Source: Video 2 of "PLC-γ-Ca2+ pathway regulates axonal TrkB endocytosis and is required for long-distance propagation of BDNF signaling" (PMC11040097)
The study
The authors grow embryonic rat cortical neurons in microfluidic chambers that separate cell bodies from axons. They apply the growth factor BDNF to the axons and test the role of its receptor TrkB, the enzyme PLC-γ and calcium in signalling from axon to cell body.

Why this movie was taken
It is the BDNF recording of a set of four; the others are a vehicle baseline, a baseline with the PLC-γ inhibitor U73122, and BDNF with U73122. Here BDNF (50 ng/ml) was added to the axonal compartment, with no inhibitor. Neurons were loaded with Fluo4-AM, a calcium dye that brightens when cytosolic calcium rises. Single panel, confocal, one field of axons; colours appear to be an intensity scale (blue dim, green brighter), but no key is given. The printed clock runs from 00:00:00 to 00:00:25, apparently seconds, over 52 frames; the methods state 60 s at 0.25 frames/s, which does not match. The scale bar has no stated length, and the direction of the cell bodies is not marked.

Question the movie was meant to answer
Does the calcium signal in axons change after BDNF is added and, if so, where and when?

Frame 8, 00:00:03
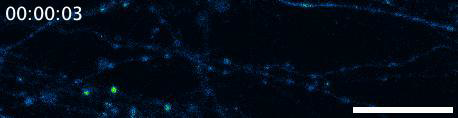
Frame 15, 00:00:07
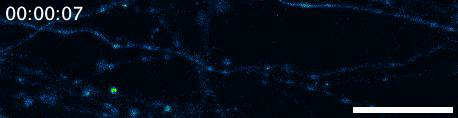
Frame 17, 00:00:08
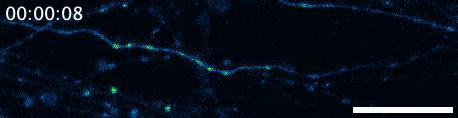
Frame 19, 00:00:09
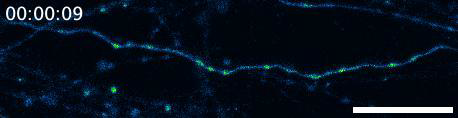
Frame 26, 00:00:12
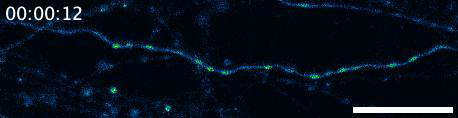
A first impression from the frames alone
One axon switches to high calcium as a one-way front of nearly constant pace and strength. Seen in frames: Fluo4 rises first in the outer and arching stretch (frames 14-15), then past the crossing (17), up to the low bend and just beyond (18), and at the far end last (19-21). Segments already passed stay high, and the far end becomes about as bright as the start. Established: diffusion of buffered calcium slows and weakens with distance, and one action potential would cross this field within milliseconds. Inference: the signal is renewed locally, by ER release or by regenerative entry. The background asks only whether, where and when calcium changes, so a travelling switch in a single axon is a specific result. The clock gives about 0.5 s per frame but the methods give 4 s, so speed may be wrong by up to about eightfold, which affects which mechanism is plausible.

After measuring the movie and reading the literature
Slow calcium front sweeps along one axon
After the growth factor BDNF was added, one axon in the field brightened from left to right as a slow calcium front that did not fade and left the axon bright, an event the paper itself already shows and times.

The tests that would fix the mechanism (store and entry blockers, faster imaging) do not exist in these files, and there is only one BDNF-alone movie. So what follows is one axon in one movie.

That axon switches from dim to bright as a travelling front, and the front is real. Half-rise moves from frame 14.2 at the left edge to 18.7 at the right, close to linear in distance, at about 96 px per frame. The pace is not strictly constant: the middle third runs at 75 px per frame against 118 and 97 on either side, and a slowing term is borderline in one colour measure and absent in the other. From frame 16 the front does not broaden, and the rise is at least as large at the far end. About 90% of it remains at the end. Drift and saturation do not explain it.

The field behaves as the reader implied. None of 69 other sites rises more than 1.3-fold after the front, and 15 later dim below 0.8-fold. Five small spots brighten at unrelated times. The same axon under vehicle stays flat, and neither U73122 movie shows a front.

Local renewal is supported, not shown. Diffusion from the edge fits worse than a steady front (RMS 0.21 against 0.06). A model of calcium waves makes the same distinction between stable and fading waves, though for a much faster wave. Store release and calcium entry cannot be separated; in hippocampal slices, BDNF's effect on transmitter release needs both. The long plateau hints at entry or failed clearance (inference). An arriving agonist front or spreading injury is less likely but not excluded; the axon does not become more beaded.

The timing conflict can be resolved. Figure 4A shows this axon with arrowheads at 48, 51, 54 and 57 s, matching frames 16-19, so the interval is 3 s. Neither the printed clock nor the 4 s in the Methods fits; Figure 4B's 153 s axis agrees. If the bar is 10 µm, the speed is about 3.2 µm/s, near the lowest value in Figure 4C.

The finding is therefore in the paper: it reports spread across the field, a mean speed of 4.47 µm/s, and calcium waves. Its model figure draws no wave. Left over, for this one axon, are the unfading front, the sustained rise where the text says transient, an origin outside the field, and the silent neighbours. 'Retrograde' cannot be checked because the cell-body side is not marked.

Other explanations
1. Passive diffusion from an off-field source, about 5%. Against: near-linear timing, no weakening. For: borderline slowing term. 2. An extracellular front (arriving BDNF) switching on each segment in turn, about 12%. Against: 0 of 69 other sites rise. For: the axon runs along one axis, and neighbours might lack receptor; flow direction is not marked. 3. Injury or membrane failure spreading along one axon after pipetting, about 12%. For: a single axon, sustained, off-field origin, and 15 of 69 other sites dim. Against: the axon does not get wider or more beaded (width SD 2.05 to 1.82 px, bead variation 0.44 to 0.31), and the paper reports block by U73122. No viability test exists. 4. Action potentials, under 3%: one would cross about 45 µm in under a millisecond (established); spiking as a contributor is untested. 5. Drift, focus, display or splice artefact, under 1%.

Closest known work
PMC11040097 (source, passages read): same event, same axon, speed measured. Left over: near-constant pace, unfading amplitude, sustained end state and silent neighbours, in one axon. PMC6045568 (passages read): modelled neuronal calcium waves; stable ones keep speed and shape, abortive ones slow and fade; its example is about 1 µm/ms in a ryanodine-driven dendrite, several hundred times faster. PMC3397209 (passages read): BDNF raises presynaptic release through TrkB, calcium stores and TRPC channels; a candidate mechanism, but no propagating wave in the passages read. PMC5214882 (passages read): axonal netrin-1 raises calcium activity in cell bodies; spread is inferred, no front imaged in the passages read.

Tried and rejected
Global artefacts (drift, focus, display change) rejected. An edge-source diffusion front rejected by fit. A field-wide front looked for in neighbours and not found. Control movies searched with a step detector that finds up to 876 pixels in the main movie and 0 in Videos 1, 3 and 4 (every third frame listed). Video 3 has an early rise in several bands at once, not a front. The early frame-5 hit was followed up: small spots at the left, (y 101, x 29) and (y 66, x 110), off the traced axon. Beading as a sign of injury looked for and not found to increase. A check failed with an index error and was rerun as a check. Literature searches found no other BDNF axonal front; the search covers open-access titles and abstracts only.

